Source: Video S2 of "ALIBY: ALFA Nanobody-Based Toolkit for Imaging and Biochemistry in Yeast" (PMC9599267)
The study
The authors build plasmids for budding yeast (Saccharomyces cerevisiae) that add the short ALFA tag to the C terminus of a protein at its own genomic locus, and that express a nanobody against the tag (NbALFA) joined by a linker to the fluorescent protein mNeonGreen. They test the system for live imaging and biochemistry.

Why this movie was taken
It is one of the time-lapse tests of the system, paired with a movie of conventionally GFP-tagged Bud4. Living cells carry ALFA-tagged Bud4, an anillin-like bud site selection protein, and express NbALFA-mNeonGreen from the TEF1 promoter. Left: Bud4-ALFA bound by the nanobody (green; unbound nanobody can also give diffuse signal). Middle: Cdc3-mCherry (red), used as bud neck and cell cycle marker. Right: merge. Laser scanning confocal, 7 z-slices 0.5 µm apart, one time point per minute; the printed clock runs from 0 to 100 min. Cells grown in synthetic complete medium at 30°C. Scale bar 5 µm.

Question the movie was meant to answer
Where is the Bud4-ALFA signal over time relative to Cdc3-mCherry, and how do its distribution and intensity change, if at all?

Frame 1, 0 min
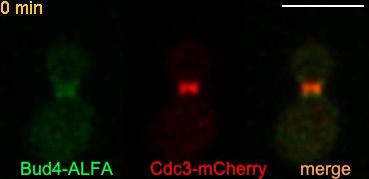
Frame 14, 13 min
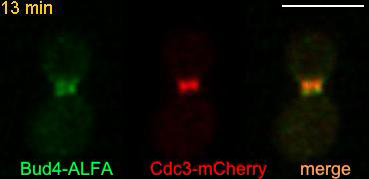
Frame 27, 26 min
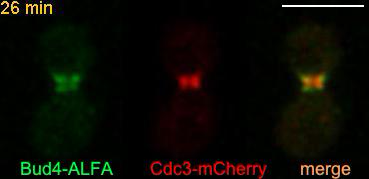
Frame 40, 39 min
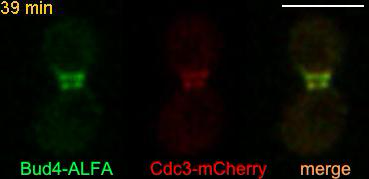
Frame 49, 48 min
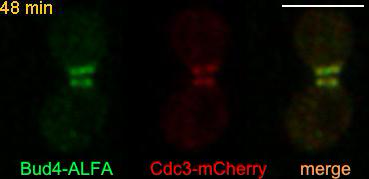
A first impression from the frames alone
Bud4 seems to load the mother-side rim of the septin hourglass first, and the bud-side rim only later. Seen: from about 2 to 13 min the merged neck has Bud4 excess along its mother-side edge, while the bud-side edge stays richer in Cdc3. From about 14 to 26 min Bud4 excess appears at both edges. When Bud4 returns to the new collar at 91 to 100 min, its weak signal also lies mainly on the mother side. A fixed channel offset could mimic this, but Cdc3 and Bud4 bands coincide on both rings at 34 to 48 min, which argues against a constant shift. Inference: the two rims of the hourglass may become competent to bind Bud4 at different times, for example through kinase or septin-state asymmetry, or because the mother supplies Bud4 first. Earlier notes mention the early edge but not this ordered, possibly repeated polarity.

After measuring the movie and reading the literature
Bud4 early neck edge leans mother-side, modestly
In both yeast cells filmed (two of two), the early Bud4 signal at the neck seems to lean toward the mother cell and the bud-side edge gains proportionally more later, but both edges carry Bud4 from the start once the edge positions are tied to the septin marker, and much of the coloured edge in the merged movie is misalignment between the two colour channels.

The test that weakens the claim comes first. When the two rim positions of the Bud4 cell are tied to the septin marker, both rims already carry Bud4 at the start, mother 36 and bud 34 grey levels at 0-4 min, 46 and 50 at 5-13. "Mother rim first, bud rim only later" is therefore not supported as written. Bead registration and many cells in other orientations are needed, and neither is available: the evidence is two cells, both with the bud upward.

Why the merge misled: green sits toward the mother of red by 98 nm early, but still by 68 nm at 34-48 min, where the reader thought the bands coincided. Cell bodies give a similar 61-73 nm offset. After correction the early centroid lead is 10-16 nm.

What remains is a modest early lean. The green profile alone, which no channel offset can reshape, starts with a bud-side tail and loses it (skew -0.34 to +0.04, rho 0.76); Bud4-GFP changes in the same direction more weakly (rho 0.46), while both Bni5 movies do not. As a fraction of late level, early mother and bud rims are 0.63 and 0.44 in the ALFA cell, 0.63 and 0.40 in the GFP cell, or 0.58 and 0.49 there with a harsher background. The GFP movie's channel offset points the other way, so offset does not explain its mother lean.

Results against even this: in Bud4-GFP the corrected centroid does not steadily decline, and its half-collar index is flat with the harsher background (rho -0.01). Registration from cell bodies is poor enough to create a false trend in Bni5-ALFA (rho 0.87), bigger than the main-movie effect. Bni5, a single narrow band, cannot rule out that two rims simply become resolvable as the collar widens. Cdc3 symmetry about its own centre is a weak control. The repeat at the second collar is faint.

I put a modest early lean in these 2 of 2 cells at about 55%, and the strict sequence at about 15%. Cause is untested.

The paper does not mention rim order; Fig. 3e is not split by rim, though the early edge is visible in Fig. 3a. The nearest opened source reports Bud4 on both outer zones and a stronger need for it on the mother side. I found no report of loading order, but Kang 2013 could not be opened and Chen 2020 and Wloka 2011 were not reachable by search.

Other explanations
1. Channel misregistration: explains most of the merge edge in the main movie (61-73 of 68-98 nm). It cannot change green-only skew. As whole cause of the finding: about 20%. Important caveat: registration from cell bodies drifts (Bud4-GFP -33 to -97 nm; Bni5-ALFA +86 to -24 nm). Applied to Bni5-ALFA it creates a false trend (index -0.26 to 0.30, rho 0.87), larger than the registered effect in the main movie. The flat Bni5 index of a check used offsets close to Bni5's own mean centroid, so it tests only for a trend, not for absence of bias.
2. Mother cytoplasm under a dim early signal: no real effect in the main movie; in Bud4-GFP a step background lowers the early half-index from 0.38 to 0.25 and removes its trend. About 10%.
3. Geometry: neck tilt, focus, or a collar that widens and resolves into two rims, so that symmetric growth looks ordered. Rims are close to the resolution limit (sigma 0.19-0.20 µm, separation 0.39-0.53 µm). Bni5 is one narrow band and does not control for this; nor does Cdc3 asymmetry about its own centre, which is near zero almost by construction. About 15%.
4. Nanobody artefact: disfavoured, since GFP leans the same way.

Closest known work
Nearest opened: PMC8656427, review. Same: Bud3/Bud4 join the hourglass after S/G2, occupy both outer zones, and Bud4 is likely needed for filament stability especially on the mother side; without Bud4 the mother-side ring is preferentially lost. Left as new: only the modest early mother lean of Bud4 itself and its lessening.
Also opened: PMC11433133 (Bud3/Bud4 pattern and stabilise the double ring; no rim loading order in passages read); PMC5413497 (asymmetric septin loss without Bud4); PMC9175976, PMC10617600, PMC3050797: recruitment or double rings, no rim order in passages read; PMC12591035: no match for Bud4 or mother side.
Could not be opened: PMC3635463 (Kang 2013). Chen 2020, Wloka 2011 and Sanders 1996 did not appear in the searches. An earlier display of this in their figures cannot be excluded.

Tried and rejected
Red/green threshold centroids: noisy and mixed with offset. Two-rim fits to unsplit Cdc3 and to Bni5: not identifiable. Free-centre two-rim fits to Bud4: gave a strong sequence (45/23 to 57/81) that did not survive anchoring to Cdc3 (36/34 to 59/81), so I no longer rest on them. Time-varying registered index: abandoned as a trend test because it makes a false trend in Bni5-ALFA. First second-collar crop missed the main collar, redone in a check.

